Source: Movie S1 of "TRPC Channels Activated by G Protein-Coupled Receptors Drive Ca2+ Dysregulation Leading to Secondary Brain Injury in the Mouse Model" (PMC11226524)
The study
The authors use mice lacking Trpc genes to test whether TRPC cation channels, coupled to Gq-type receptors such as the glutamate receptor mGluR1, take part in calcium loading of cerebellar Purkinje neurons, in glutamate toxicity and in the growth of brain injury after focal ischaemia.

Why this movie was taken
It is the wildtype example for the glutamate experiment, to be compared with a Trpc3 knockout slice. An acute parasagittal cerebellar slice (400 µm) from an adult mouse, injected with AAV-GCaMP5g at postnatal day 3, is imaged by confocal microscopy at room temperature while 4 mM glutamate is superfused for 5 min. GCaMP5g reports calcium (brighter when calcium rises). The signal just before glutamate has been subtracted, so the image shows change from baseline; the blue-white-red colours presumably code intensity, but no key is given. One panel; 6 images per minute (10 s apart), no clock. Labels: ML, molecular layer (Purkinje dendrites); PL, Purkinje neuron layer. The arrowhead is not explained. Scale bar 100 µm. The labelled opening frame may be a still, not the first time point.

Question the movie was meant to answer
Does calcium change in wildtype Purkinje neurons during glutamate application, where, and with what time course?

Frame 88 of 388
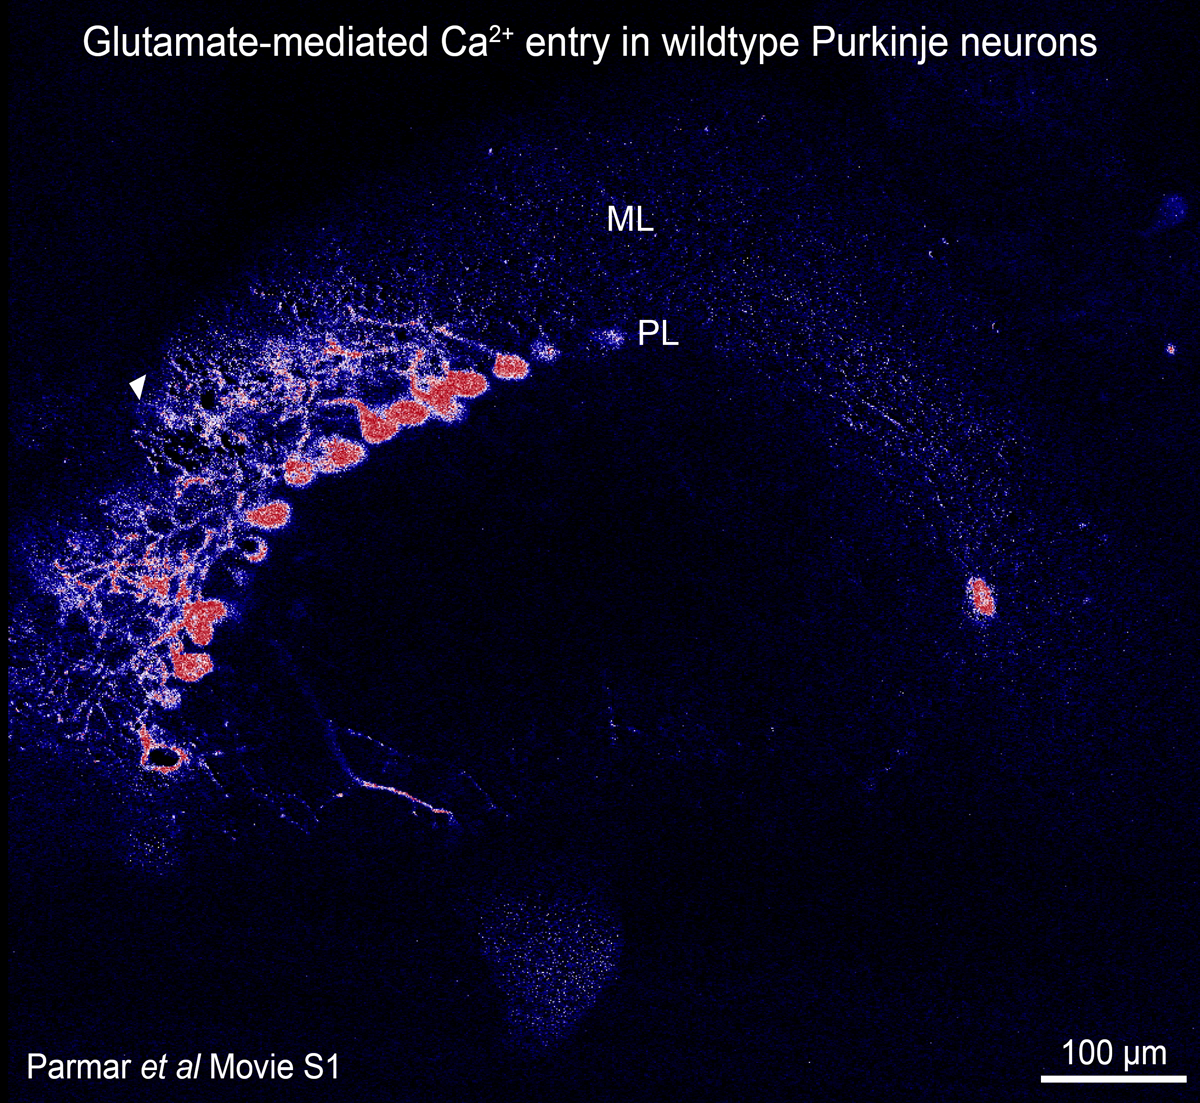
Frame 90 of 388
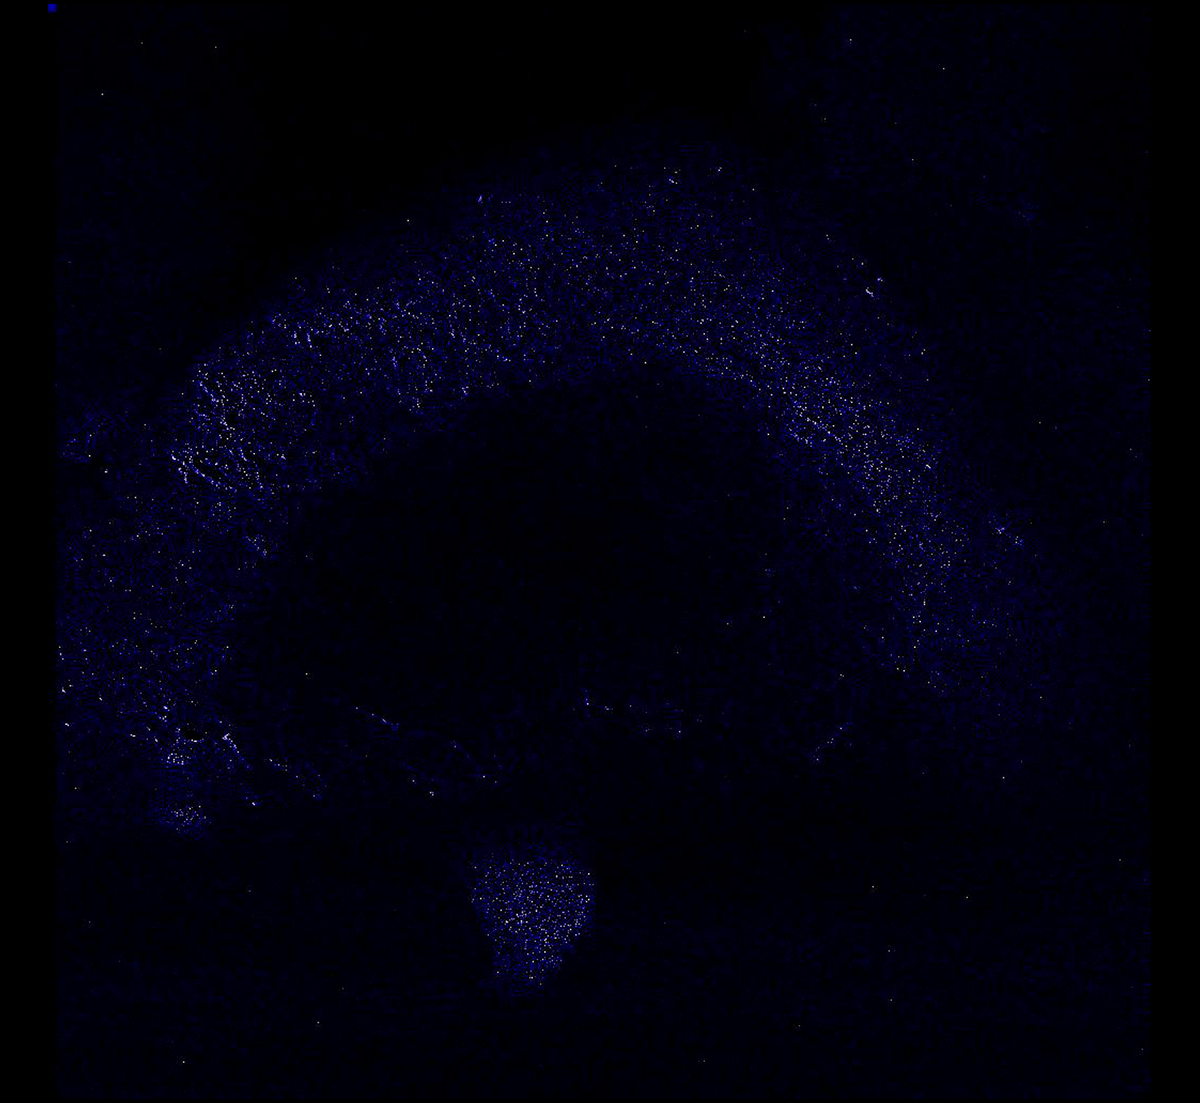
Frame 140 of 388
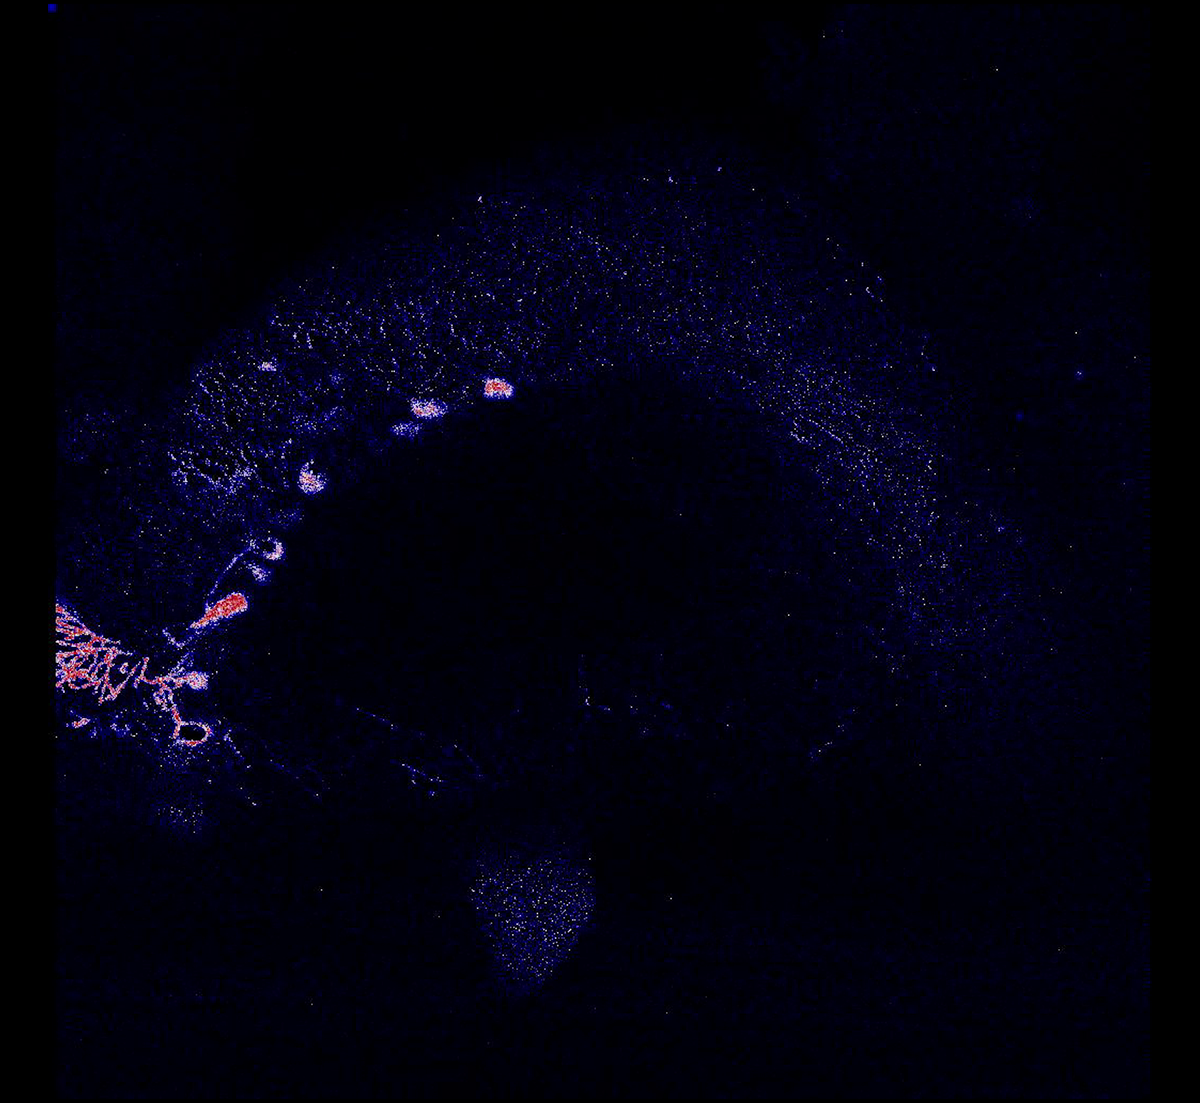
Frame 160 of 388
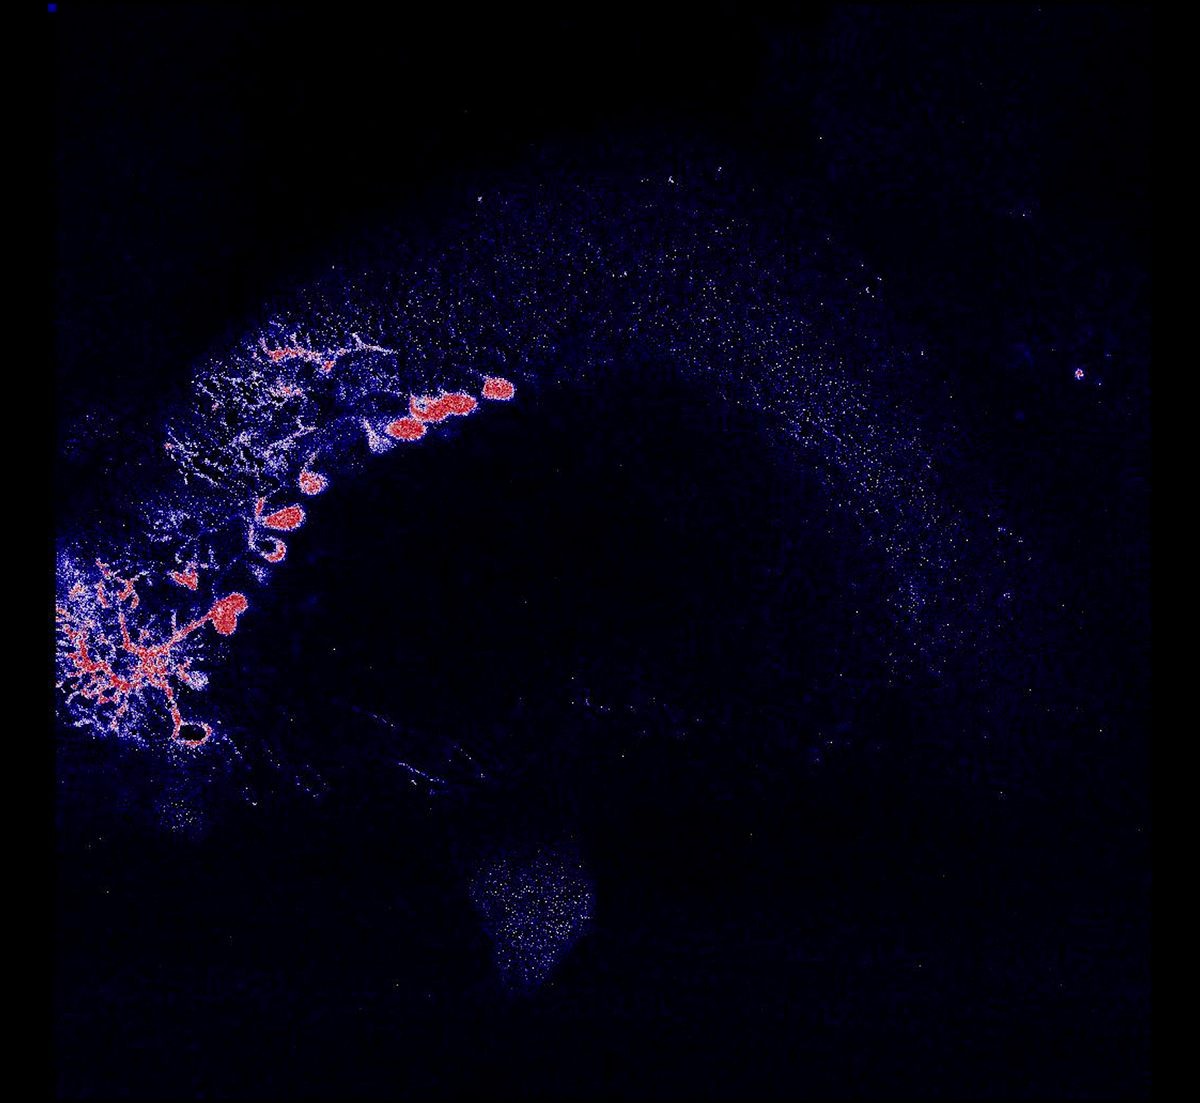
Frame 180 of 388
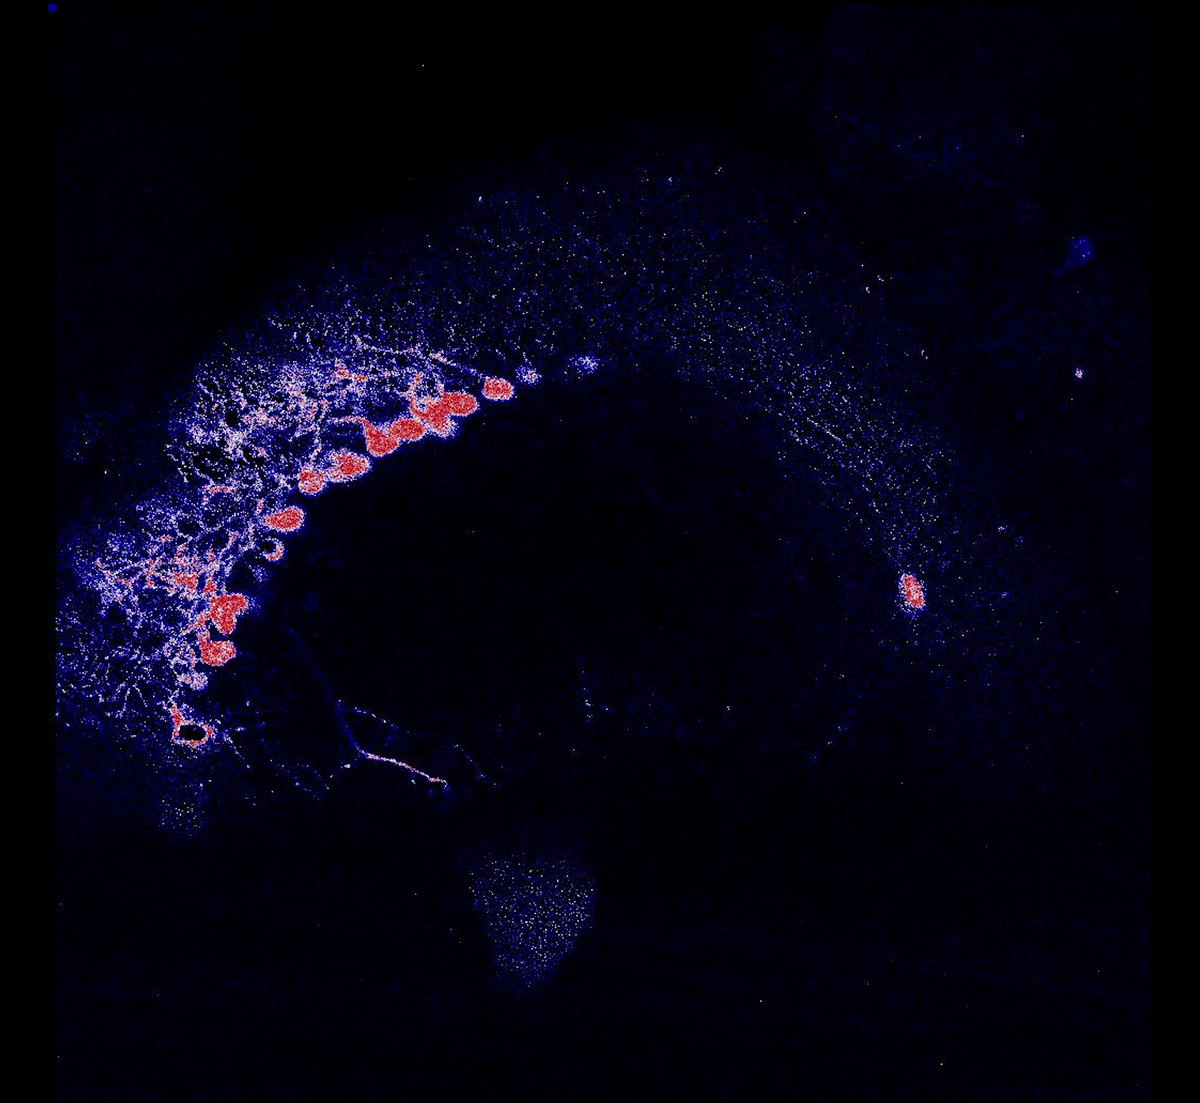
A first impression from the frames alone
Loading begins in isolated distal branches and fills toward the trunk over tens of seconds, with a possible brief early transient in the first branch. At frames 120-130 short branches well away from the Purkinje layer are lit with no visible trunk. By 140 many branches nearer the outer part are filled, and only by 152 is a strong trunk continuous with a soma. Part of the first-lit branch looks weaker at 140 before the whole tree fills at 152, so the front may move through the tree rather than simply accumulate. A 20-30 s spread is far slower than a dendritic calcium spike. Inference: branch-autonomous depolarisation, a store-release wave, or local glutamate arrival. A separate superficial branch at 152 shows a similar trunkless start. One soma further along is already loading by 130, so dendrite-first is not universal.

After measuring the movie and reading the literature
Glutamate calcium signal sweeps inward along some dendrites
When a slice of mouse cerebellum is flooded with glutamate, calcium in some Purkinje neurons rises first in far-out dendrite branches and moves inward at a few micrometres per second, fading behind itself; the cause is not known.

First, what is missing: no glutamate measurement, blocker, uniform uncaging, z stack or sampling faster than 10 s exists here, so the cause is untested.

The observation holds. Each image is held for ten movie frames, so the reader's window is four images at 30-60 s. From a quiet baseline, an outer branch of the first tree lights alone at 30 s, the next inner segment at 40 s, the trunk and soma rim at 50 s. The outer branch goes dark meanwhile: 89% of its pixels are near baseline 20 s later, against 8-20% for the next three cohorts, with no lateral drift. So the brief transient is real. That the same branch relights is not shown, because relit pixels match chance overlap.

The superficial branch is cleaner: its apparent soma is lit by 50 s, the distal 50 µm at 60 s, the middle at 70-90 s, and segments near the soma peak at 100-110 s after the distal end has faded. Here the trunk, not the soma, comes last.

In all, 2 of 3 traced paths run inward, both in one wildtype slice. In the Trpc3 knockout slice, one dense tree carries a band towards its soma row over some tens of seconds, roughly but not strictly in order. One traced knockout cell did not show the order: it seems to fill from both ends, and another looks proximal-first. TRPC3 is thus unnecessary for the band in that one tree; nothing wider follows. DHPG gave too little dendritic signal to test.

The most economical cause is glutamate entering from the outer molecular layer and moving inward against uptake, with each stretch responding for 20-30 s. Neighbouring trees progressing together fit this. Early somata, the dark wake and poor planar fits do not follow from it alone. A cell-autonomous wave remains open, though modelled ryanodine waves are far faster. Sparse sampling of local events may explain the first branch, and focus changes cannot be fully excluded.

The paper shows peak stills, soma traces and whole-field averages; its text and supplement do not describe order within dendrites. A peak still misses segments already faded or not yet lit (inference). I found no printed report of this in Purkinje cells, but could search only openly licensed titles and abstracts. 

Decisive test: a glutamate sensor beside calcium imaging at 1 Hz or faster, or uniform uncaging with store and channel blockers.

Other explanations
1. Cell-autonomous inward wave (store release or slow regenerative entry), ~25%. For: band with dark wake, follows dendrites. Against: neighbours move together; no blocker; modelled ryanodine waves run ~1 µm/ms (PMC6045568). 
2. Local dendritic events sampled every 10 s, ~12%. For: first branch is one bright image and a decaying one; KO lower cell lights almost at once. Against: 40-50 s ordered progression in the second WT tree. 
3. Out-of-plane trunk, swelling or overlapping cells as the whole account, ~8%. For: one optical plane, overlapping trees, relighting at chance. Against: the trunk later appears in that plane with <=0.2 px lateral drift. 
4. Raster-scan artefact: rejected. Dwell 3.15 µs implies a few seconds per scan (inference), so a ~45-row branch takes a fraction of a second; no common horizontal cut-off. 
5. TRPC3 as a requirement: not supported, from one KO tree.

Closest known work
Nearest opened: the source, PMC11226524 (same movies): reports amount and overall time course of dendritic and somatic loading. What is left as new is only the order within dendrites and the dimming wake. 
PMC6045568 (opened, passages): model of travelling dendritic calcium waves; ryanodine driven, ~1 µm/ms, far faster. 
PMC12485914 (opened, one passage): model with proximal/distal calcium differences in hypoxia; not Purkinje, no inward wave in that passage. 
PMC8899209 (opened, passages): Purkinje TRPC3 signalling model; no propagation result seen. 
PMC4183427 and PMC5675856 (abstract openings only): climbing-fibre dendritic calcium; oxygen-glucose deprivation in Bergmann glia. 
From memory, untested: distal-to-soma calcium failure in CA1 neurons under long NMDA exposure (Shuttleworth/Connor); search 33 did not return it.

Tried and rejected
Against my reading: KO lower cell path shows no distal-to-proximal order (half-max 80-90 s at 0-94 µm, with 80 s at both 12 and 94 µm); by eye, distal branches and the stub beside the soma both light at 80-90 s and the gap closes by 100 s, i.e. filling from both ends. A second KO cell at about (950, 570) already has its proximal dendrite lit at 90 s with little distal signal (image; not traced). Somata lead in several cells. Planar fit poor (R2 0.58 and 0.20). Relighting at chance. Row-band scan artefact rejected. Drift <=0.2 px (the first drift script failed). Shift-match: best at zero shift in the next image, so the branch did not move. DHPG comparison: too little dendritic signal.

